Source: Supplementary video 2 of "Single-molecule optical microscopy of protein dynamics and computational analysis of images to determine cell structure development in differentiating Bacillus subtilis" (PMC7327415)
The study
The authors image the membrane phosphatase SpoIIE in live Bacillus subtilis during spore formation, when a cell divides asymmetrically into a small forespore and a larger mother cell. They ask where SpoIIE is, how many molecules there are and how it moves.

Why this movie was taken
It is one of three example Slimfield (fast single-molecule fluorescence) recordings. SpoIIE is fused to the yellow fluorescent protein mYPet, apparently shown in green. Sampling is 5 ms per frame at room temperature, focused near mid-cell; mYPet can photobleach under the laser. Single panel, one cell. The dotted outline is presumably the segmented cell boundary and the dotted vertical line the computed forespore/mother cell interface, with the smaller compartment at left. Thin white lines are probably software tracks of detected spots. The clock is printed in ms (0 to 345). A scale bar is drawn but its length is not given; the sporulation stage is not stated.

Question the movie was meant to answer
How is SpoIIE-mYPet signal distributed in the cell, and how does it behave over a few hundred milliseconds?

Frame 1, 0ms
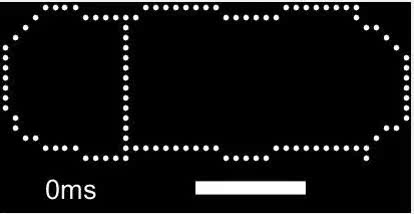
A starving Bacillus subtilis cell has begun making a spore, and the overlay divides its outline into two unequal compartments: a forespore taking up roughly the first 30% of the cell's length and a larger mother cell. The dotted interface is computed, so it shows where the septum should lie but not whether it has closed or begun to curve during engulfment, nor whether the cell is yet committed to sporulation.

SpoIIE is a phosphatase anchored in the membrane by ten transmembrane segments. In other work it joins FtsZ at the polar division site, helps build the thin sporulation septum, and then becomes enriched in the forespore (PMC4714977). There it dephosphorylates SpoIIAA, which pulls the anti-sigma factor SpoIIAB off σF and so starts the forespore's own gene programme. Where SpoIIE sits, and whether it is free or clustered, therefore bears on how one compartment gets a different fate. The recording should show this through mYPet brightness and movement over milliseconds, far too briefly to follow septation or engulfment.

At 0 ms no SpoIIE-mYPet signal is visible in either compartment or at the interface. This probably means excitation has not begun, rather than that the cell lacks SpoIIE, so its distribution cannot be judged yet.

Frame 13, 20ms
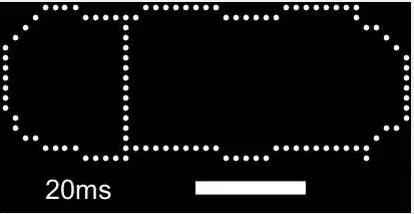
SpoIIE-mYPet still gives no visible signal at 20 ms. The forespore, the mother cell and the interface between them have all stayed dark through successive 5 ms exposures, so the protein's location and clustering remain unknown.

The uniform darkness supports the earlier reading that excitation has not yet begun. A sporulating cell lit strongly enough for single-molecule detection would normally show at least some diffuse autofluorescence, as well as any labelled SpoIIE, and neither is visible here. Photobleaching is a poor explanation because no bright phase came before the dark one. Blinking is also unlikely, since it would have to silence every mYPet molecule at once. A cell that makes very little SpoIIE cannot be strictly excluded until signal appears.

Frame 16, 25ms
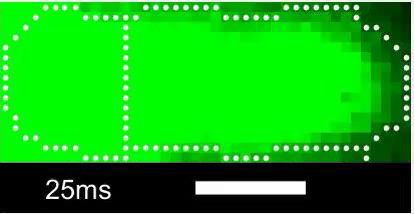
The cell already held abundant SpoIIE-mYPet, and the laser has now revealed it: within one 5 ms step both compartments go from dark to intensely bright. No bacterium could make, fold and mature a fluorescent protein that fast, so this confirms that excitation was off before and rules out the low-SpoIIE explanation left open earlier. Autofluorescence presumably adds to the signal.

The forespore and most of the mother cell are at the display's maximum, which hides any enrichment at the septum and any individual clusters. The distribution is still lopsided. Signal fades toward the mother cell's far pole, while at the forespore end it spills past the outline. That fits more SpoIIE toward the forespore, as known from other work, but uneven illumination or a neighbouring cell could contribute. Mother-cell brightness probably includes SpoIIE in membrane above and below the focal plane. Bleaching should thin the glow enough to separate these pools.

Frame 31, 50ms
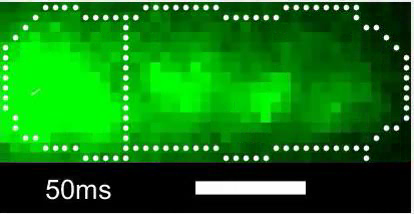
The forespore probably holds more SpoIIE than the mother cell, and bleaching now makes this visible. After peaking at about 30 ms, the signal falls from 35 ms onward. The mother cell's far pole drops below the display maximum first, but it was the dimmest region to begin with, so this need not mean faster loss there. By 50 ms over half of the forespore is still at display maximum, while the mother cell has thinned to a haze that is brighter near the interface and holds two patches still close to maximum. Loss this fast and cell-wide is photobleaching, not SpoIIE degradation, although uneven illumination could exaggerate the contrast. The far pole also brightened between 25 and 30 ms, so some of the fade I noted there probably came from a partial first exposure.

The forespore signal fills the compartment's interior and polar side and dims at the computed interface, which argues against a dominant septal pool here. In other work, SpoIIE moves from the septum to the forespore pole, where it is stabilised (PMC4714977); this cell may be at that stage. A short track in the forespore suggests a detected spot that moves little. The mother-cell patches may be small SpoIIE clusters or overlapping molecules.

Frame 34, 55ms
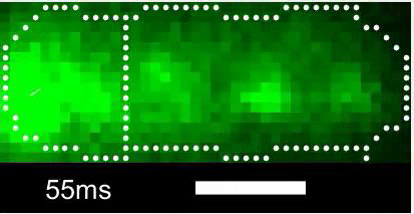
The forespore's SpoIIE is starting to resolve into a pool weighted toward its pole. As mYPet bleaches, the saturated area shrinks most on the side facing the mother cell, leaving a bright polar mass and a narrower extension that stops short of the computed interface. Saturation had made this signal look like an even fill. The remaining pattern strengthens the case for a polar pool over a septal one, though illumination could still bias it. The forespore track barely lengthens, consistent with a spot that moves little over 5 ms.

Mother-cell SpoIIE changes unevenly. The patch nearest the interface dims and breaks up, the middle one stays bright and becomes more compact, and a faint one toward the far pole becomes slightly clearer. Losses this patchy suggest few emitters per patch, with bleaching, blinking and short-range diffusion probably all contributing. The middle patch is the best candidate for a slow-moving cluster. All three lie near the cell's midline, so they may sit in membrane above or below the focal plane.

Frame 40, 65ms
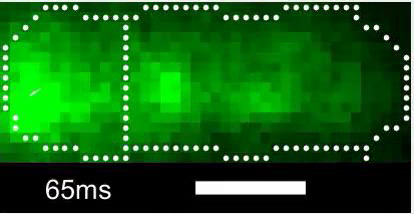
The mother cell's SpoIIE spots are turning over within single 5 ms steps, while the forespore pool stays polar as it bleaches. The middle patch drops sharply by 60 ms and stays dim, so I was too quick to call it the best candidate for a slow cluster. Over the same step the patch nearest the interface brightens, then tightens into a compact spot by 65 ms. Bleaching cannot add signal, so labelled SpoIIE probably diffused together or into focus there, or mYPet recovered from a dark state. A direct transfer from the middle patch is unlikely: it lies about a quarter of a cell length away, too far for typical membrane-protein diffusion in 5 ms. The far patch brightens slightly, then fades.

In the forespore, the saturated area holds at 60 ms and then contracts toward the pole, with the extension toward the interface dimming. The track there barely changes, consistent with a confined spot. No bright septal band emerges.

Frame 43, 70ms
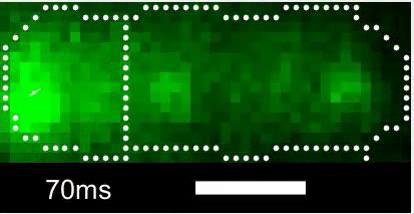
The mother cell's SpoIIE signal is thinning to a few separate spots as mYPet bleaches, and those spots change independently. The spot nearest the interface dims and spreads slightly but stays in place, suggesting slow-moving SpoIIE that has lost some active fluorophores, although a little local diffusion would look similar. The middle patch fades almost into the surrounding haze, while a compact spot brightens near the far pole, where only a faint patch was present. This gain against cell-wide fading needs local convergence, movement into focus or recovery from a dark state. Direct transfer from the middle patch is again unlikely, as it would mean crossing roughly a fifth of the cell in 5 ms.

In the forespore, the saturated pool draws back further to the pole and its extension toward the interface fades to diffuse signal. Its track remains tightly confined. With less glare, there is still no septal band, which strengthens the case for a mainly polar pool.

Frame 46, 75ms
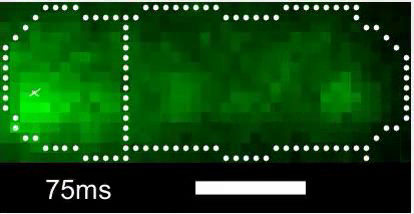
The forespore's polar side loses at least a quarter of its mYPet signal in one 5 ms step. Almost all the saturation is gone, leaving a compact core near the pole and off to one side, with weaker signal trailing toward the interface. The mother cell as a whole loses only about half that fraction, so a dip in laser power is not enough to explain this. Bleaching of many molecules is likely, perhaps with some blinking or loss of focus, although clipping had hidden part of the earlier decline. The core keeps its polar position and no septal band emerges, so the polar reading now rests on largely unsaturated signal. The track doubles back on itself at the core's edge, as expected for a confined spot, though localisation error could produce jitter this small.

In the mother cell, the spot nearest the interface fades to a faint, broader patch, consistent with few remaining emitters. The far-pole spot dims and spreads but persists close to where it was, probably a small, slow-moving SpoIIE cluster.

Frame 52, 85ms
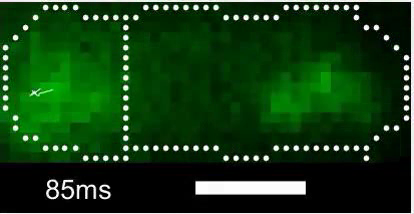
The forespore's polar SpoIIE core shrinks to a narrow remnant at 80 ms, and by 85 ms the brightest signal is a broader, dimmer patch a short way inward from the pole. The track, confined until now, makes one longer step in the same direction, away from the pole. Total forespore signal keeps falling smoothly, so the core's loss is partly a redistribution of emission within the compartment, whether some SpoIIE shifted inward or separate molecules dimmed and brightened. The polar bias among active emitters is much weaker for this one exposure. Still no septal band appears.

In the mother cell, the far-pole spot fades to a weak remnant at 80 ms while a faint spot appears near the middle of the compartment. By 85 ms the signal brightens into an elongated, two-lobed patch spanning the area between them, and the patch near the interface is gone. Local gain against bleaching suggests mobile SpoIIE entering focus or converging, or mYPet recovering from dark states. Two overlapping spots, or blur from one moving during the exposure, could give this shape.

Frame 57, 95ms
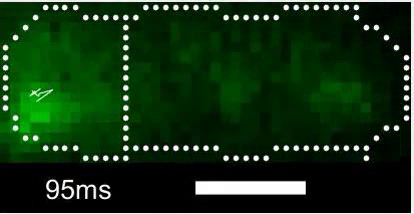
The forespore's SpoIIE is again concentrated near its pole: by 90 ms a compact spot stands out at the same place as the earlier core, while the rest of the compartment dims. It persists at 95 ms, slightly broader and shifted along the polar edge. Total forespore signal still falls from 85 to 90 ms while the polar spot gains about a fifth, so the compartment as a whole has not recovered. Permanent bleaching cannot reverse, so blinking, focus changes or local movement of surviving SpoIIE must contribute. The return to one site supports a polar pool, perhaps a small cluster held there, and still no septal band appears. The track turns back toward the pole at 90 ms, consistent with confinement. It runs just beside the brightest signal, but the same small gap was present at 75 ms, so the gap is probably an overlay shift and does not weaken the link.

In the mother cell, the two-lobed patch collapses by 90 ms to faint remnants, one back near the far pole. By 95 ms that far-pole patch remains, the other lobe is gone and a faint patch shows just past the cell's midpoint, suggesting a few mobile or blinking emitters rather than one stable cluster.

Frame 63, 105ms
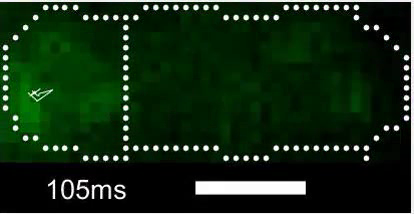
The forespore's surviving SpoIIE stays at the pole while its active mYPet runs down. At 100 ms the polar spot dims slightly and hugs the polar edge; by 105 ms it is a faint strip along that edge, down by about a third. Bleaching or blinking of the remaining emitters is the likely cause, and the strip shape fits SpoIIE in the polar membrane, though it is only a few camera pixels wide. The track takes short steps toward the pole beside this signal, still suggesting confinement. A second, weaker patch separates from the haze just inside the interface at 100 ms and is dimmer but still present at 105 ms. It could be a minor population near the septum, but it forms no band.

In the mother cell, the far-pole patch is gone at 100 ms while the faint patch just past the cell's midpoint lasts. By 105 ms that patch has gone and a small, weak spot is back near the far pole, at nearly the same place as the earlier far-pole patches, so intermittent SpoIIE there is plausible.

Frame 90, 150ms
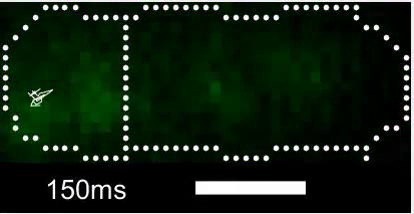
The forespore's polar SpoIIE runs down slowly and stays at the same site throughout these 45 ms. It tightens at 110 ms without brightening, shifts slightly along the polar edge by 125 ms, and is still a distinct, dim spot at 150 ms. Its track adds only short, overlapping steps, as expected for SpoIIE confined at the pole, perhaps in a small cluster, although localisation error contributes more as the signal weakens.

A second forespore patch sits just inside the interface, about a sixth of the compartment's length from it, and is detectable at every step. It briefly outshines the polar spot at 115 ms, weakens through 130 to 135 ms, and by 150 ms is as bright as what remains at the pole. Because it barely fades while the pole bleaches, it looks like a separate minor septum-side population, and transfer between the two need not be involved. In other work SpoIIE freed from the septum spreads through the forespore membranes and is later recaptured at the septum through SpoIIQ (PMC11270862), so remaining or returning SpoIIE would both fit. It is an off-centre patch and forms no band across the septum.

In the mother cell, the far-pole spot seen at 105 ms brightens in place at 110 ms, then vanishes by 120 ms. At 150 ms a small spot appears near the cell's midpoint, probably a few mobile or blinking molecules.

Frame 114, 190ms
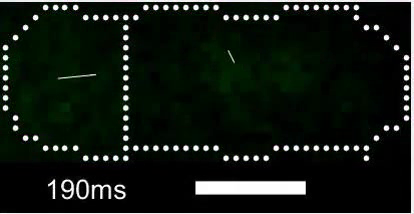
The forespore's polar and septum-side SpoIIE are both still emitting, more faintly and unsteadily. The long-lived confined track ends after 150 ms. At 155 ms the septum-side patch brightens and a new track starts beside it, then runs toward the pole by 170 ms, covering over a third of the forespore's length in about 15 ms. That would make it a mobile SpoIIE molecule, unlike the confined polar spot. However, polar signal was already present at 155 and 160 ms, so the software may have linked different emitters. The track then stalls at the pole, where a spot remains through 180 ms. Both sites brighten as the forespore recovers by about a third at 180 ms, which points to blinking or focal movement on top of bleaching.

At 185 ms the brightest forespore signal is a compact spot just inside the interface, close to the earlier septum-side patch. It is gone by 190 ms, when its track leaps over a quarter of the compartment to a place with no clear spot, probably a mislink. No septal band appears.

In the mother cell, the midpoint spot fades after 155 ms, and short tracks in scattered places suggest brief single emitters or noise. A clearer patch appears just past the cell's midpoint at 185 ms and carries a track by 190 ms.

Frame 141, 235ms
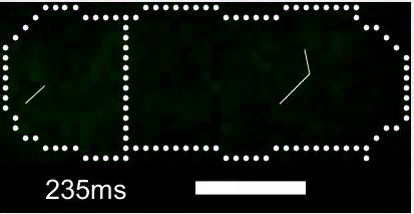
SpoIIE is now visible only through intermittent mYPet emitters, because bleaching has removed most of the signal in both compartments. The forespore flickers at several sites: weakly at the polar edge at 195 to 200 ms, at both the pole and the interior at 205 ms, in the interior alone at 210 ms, then dimly until a compact spot lights at the pole at 230 ms. The forespore tracks follow these sites with long, irregular steps, so they no longer show confinement, and the last starts at the 230 ms polar spot but has no clear spot at its end.

In the mother cell, a faint patch just past the cell's midpoint wanders locally until 215 ms, and its track follows it, doubling back. Both are gone by 220 ms, perhaps a small mobile SpoIIE population that bleached or blinked off. At 225 ms a patch appears in the middle of the mother cell and a new track starts there. Its first step covers nearly a third of the cell's width in 5 ms. Mobile B. subtilis membrane proteins diffuse at roughly 0.3 to 0.8 µm²/s (PMC6120080), which would typically carry them only about a tenth of a cell width in that time, so mislinking is likely.

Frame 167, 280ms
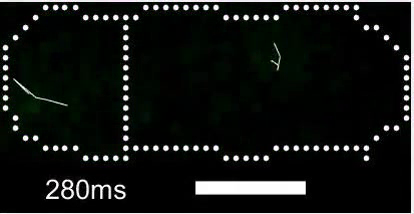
The cell still holds some photoactive SpoIIE-mYPet, which reappears in brief bursts as the background goes nearly dark. The forespore is dark at 240 ms, lights up by about half at 245 ms at the polar edge and again close to the interface, and is dim at 250 ms. It forms no band across the septum.

At 255 ms a compact spot lights up in the middle of the mother cell, the brightest single spot of this late period. It holds at 260 ms, dims by 265 ms, partly returns at 270 ms and is almost gone at 280 ms, all within a small area. Blinking or focal movement of one or a few SpoIIE molecules fits this better than bleaching alone. The track beside it makes short steps that double back through 275 ms, matching that local motion. A second, broader patch nearer the interface builds at 265 to 270 ms and then fades.

The forespore brightens diffusely at 255 ms. Its new track first steps slightly toward the interface, then poleward, and the brightest signal moves the same way, from mid-compartment at 260 ms to the polar side at 265 to 270 ms. This could be mobile SpoIIE reaching the pole, though separate emitters switching on and off would look similar. The track's last leg to the cell edge at 275 ms is not matched by the signal, which stays at the usual polar site through 280 ms.

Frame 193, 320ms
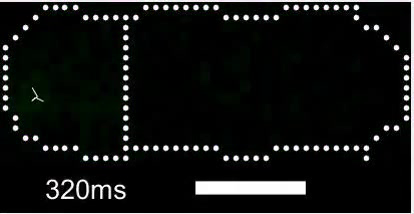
A few surviving SpoIIE-mYPet molecules produce repeated short bursts in both compartments, then the mother cell is almost dark again. In the mother cell, a compact spot appears at 285 ms just past the cell's midpoint, is gone at 290 ms, and returns at 295 to 300 ms as a broader glow with a second spot further on. After dimming at 305 ms, two patches show again at 310 ms, and all are gone by 320 ms. Mobile emitters blinking or crossing the focal plane would fit. The track's step toward the 285 ms spot spans nearly a third of the cell's width, so it probably links separate molecules. A later track shifts toward the lateral membrane in short steps from 300 to 315 ms, and a weak but distinct patch moves the same way, suggesting local SpoIIE movement.

In the forespore, signal gathers mid-compartment and to one side at 285 to 295 ms, and the long track leaves the pole to follow it, so its earlier poleward run did not show lasting capture there. At 300 ms that signal dims and the track jumps toward the interface. From 305 ms a compact spot sits at the pole, at the same site as the earlier polar core, and a new track makes only short, reversing steps beside it. This supports SpoIIE held there, though localisation error is large at this brightness. No septal band appears.

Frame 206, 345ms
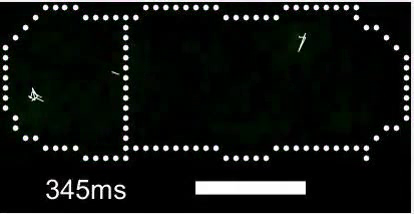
A few surviving SpoIIE-mYPet molecules still emit in both compartments, and the most persistent sits at the forespore pole. A weak polar spot is detectable at every step through 345 ms, clearest at 335 ms, and its track keeps crossing the same small area with short steps. The spot lies at the same site as the polar core of the first 180 ms, which strengthens the case for SpoIIE repeatedly found in, or held at, one part of the polar membrane. Localisation error could still supply much of the jitter.

In the mother cell, a faint patch appears near the lateral membrane toward the far pole at 325 ms, is clearest at 335 to 340 ms, then fades but remains visible at 345 ms. Its track starts with a step of about an eighth of the cell's width and then doubles back in shorter ones. This fits one or a few SpoIIE molecules moving locally after recovering from a dark state or entering focus.

The one-step track at the interface at 345 ms has no clear spot, and no septal band ever appeared.

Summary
SpoIIE is a membrane phosphatase that, in other work, helps build the sporulation septum and then activates σF in the forespore. A computed interface divides this cell into a small forespore and a larger mother cell. It stays dark until 20 ms, then at 25 ms the laser reveals SpoIIE-mYPet already present in both compartments. From 35 ms bleaching thins the signal, leaving the forespore about twice as bright as the mother cell and weighted toward its pole by 55 to 75 ms. The polar core shifts inward for one exposure at 85 ms, returns at 90 ms, and stays at the same site, weakening, to about 180 ms. From 100 ms a weaker patch just inside the interface accompanies it and last stands out at 185 ms. Mother-cell SpoIIE appears as separate patches that brighten and fade independently within 5 to 15 ms. After about 190 ms only intermittent emitters remain, but a spot is back at the same polar site from 305 to 345 ms. Between 75 and 150 ms both compartments fade with nearly the same time constant, about 60 ms. This reports fluorophore loss, not SpoIIE turnover, and the recording is too short to show division or engulfment.

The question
Partly answered. SpoIIE-mYPet is present in both compartments, more in the forespore and mainly toward its pole, with a minor septum-side patch (100 to 185 ms) but no band along the septum; at 55 to 75 ms the interface is a local minimum. The mother cell holds dimmer, transient patches (55 to 110 ms). The signal bleaches strongly, with brief gains in forespore signal at 180, 205, 245, 255 and 290 to 295 ms, and in the mother cell at 255, 265 to 270 and 285 to 300 ms. The polar spot's return at 90 ms came while total forespore signal still fell. Polar tracks stay local (50 to 80 ms, 90 to 150 ms, 305 to 345 ms), while others make long steps that may be linking errors. Saturation at 25 to 50 ms, autofluorescence, possible uneven illumination and the lack of a stated scale prevent molecule counts or diffusion rates, though similar bleaching in both compartments argues against a large illumination difference. One cell cannot establish the typical pattern: a companion recording of another divided cell also has a brighter forespore and no septal band, but its signal lies mid-forespore.

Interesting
First, SpoIIE seems to be held at one site at the forespore pole: a spot is found there in about two thirds of exposures from 65 to 345 ms, against almost none at comparison sites. In other work SpoIIE oligomerises and is captured at the pole (PMC4714977). Confidence is moderate, because signal also spills past the outline there. Imaging many cells with a membrane dye, flat-field correction and oligomerisation mutants would test it.

Second, a septum-side patch persists from 100 to 160 ms while the polar spot bleaches, and a similar spot flares at 180 to 185 ms. It could be SpoIIE left at the septum, or recaptured there by SpoIIQ at the onset of engulfment (PMC11270862). Confidence is moderate that the patch is real and low on its identity, since the interface is computed. A membrane dye, staged cells and a SpoIIQ mutant would decide. Whether it exchanges with the pole, as the 155 to 170 ms track might suggest, is uncertain because emitters at both sites could have been linked.

Third, mother-cell patches gain signal while the cell bleaches, as at 65, 70, 85 and 255 ms, and one site near the far pole recurs between 70 and 110 ms. The gains could be local movement, focus or mYPet blinking; the recurring site could reflect the second polar division site where a little SpoIIE is known to sit (PMC4714977). Confidence is high that gains occur, low on the causes. Immobilised mYPet, fixed cells, a photostable HaloTag dye and an FtsZ marker would separate these.

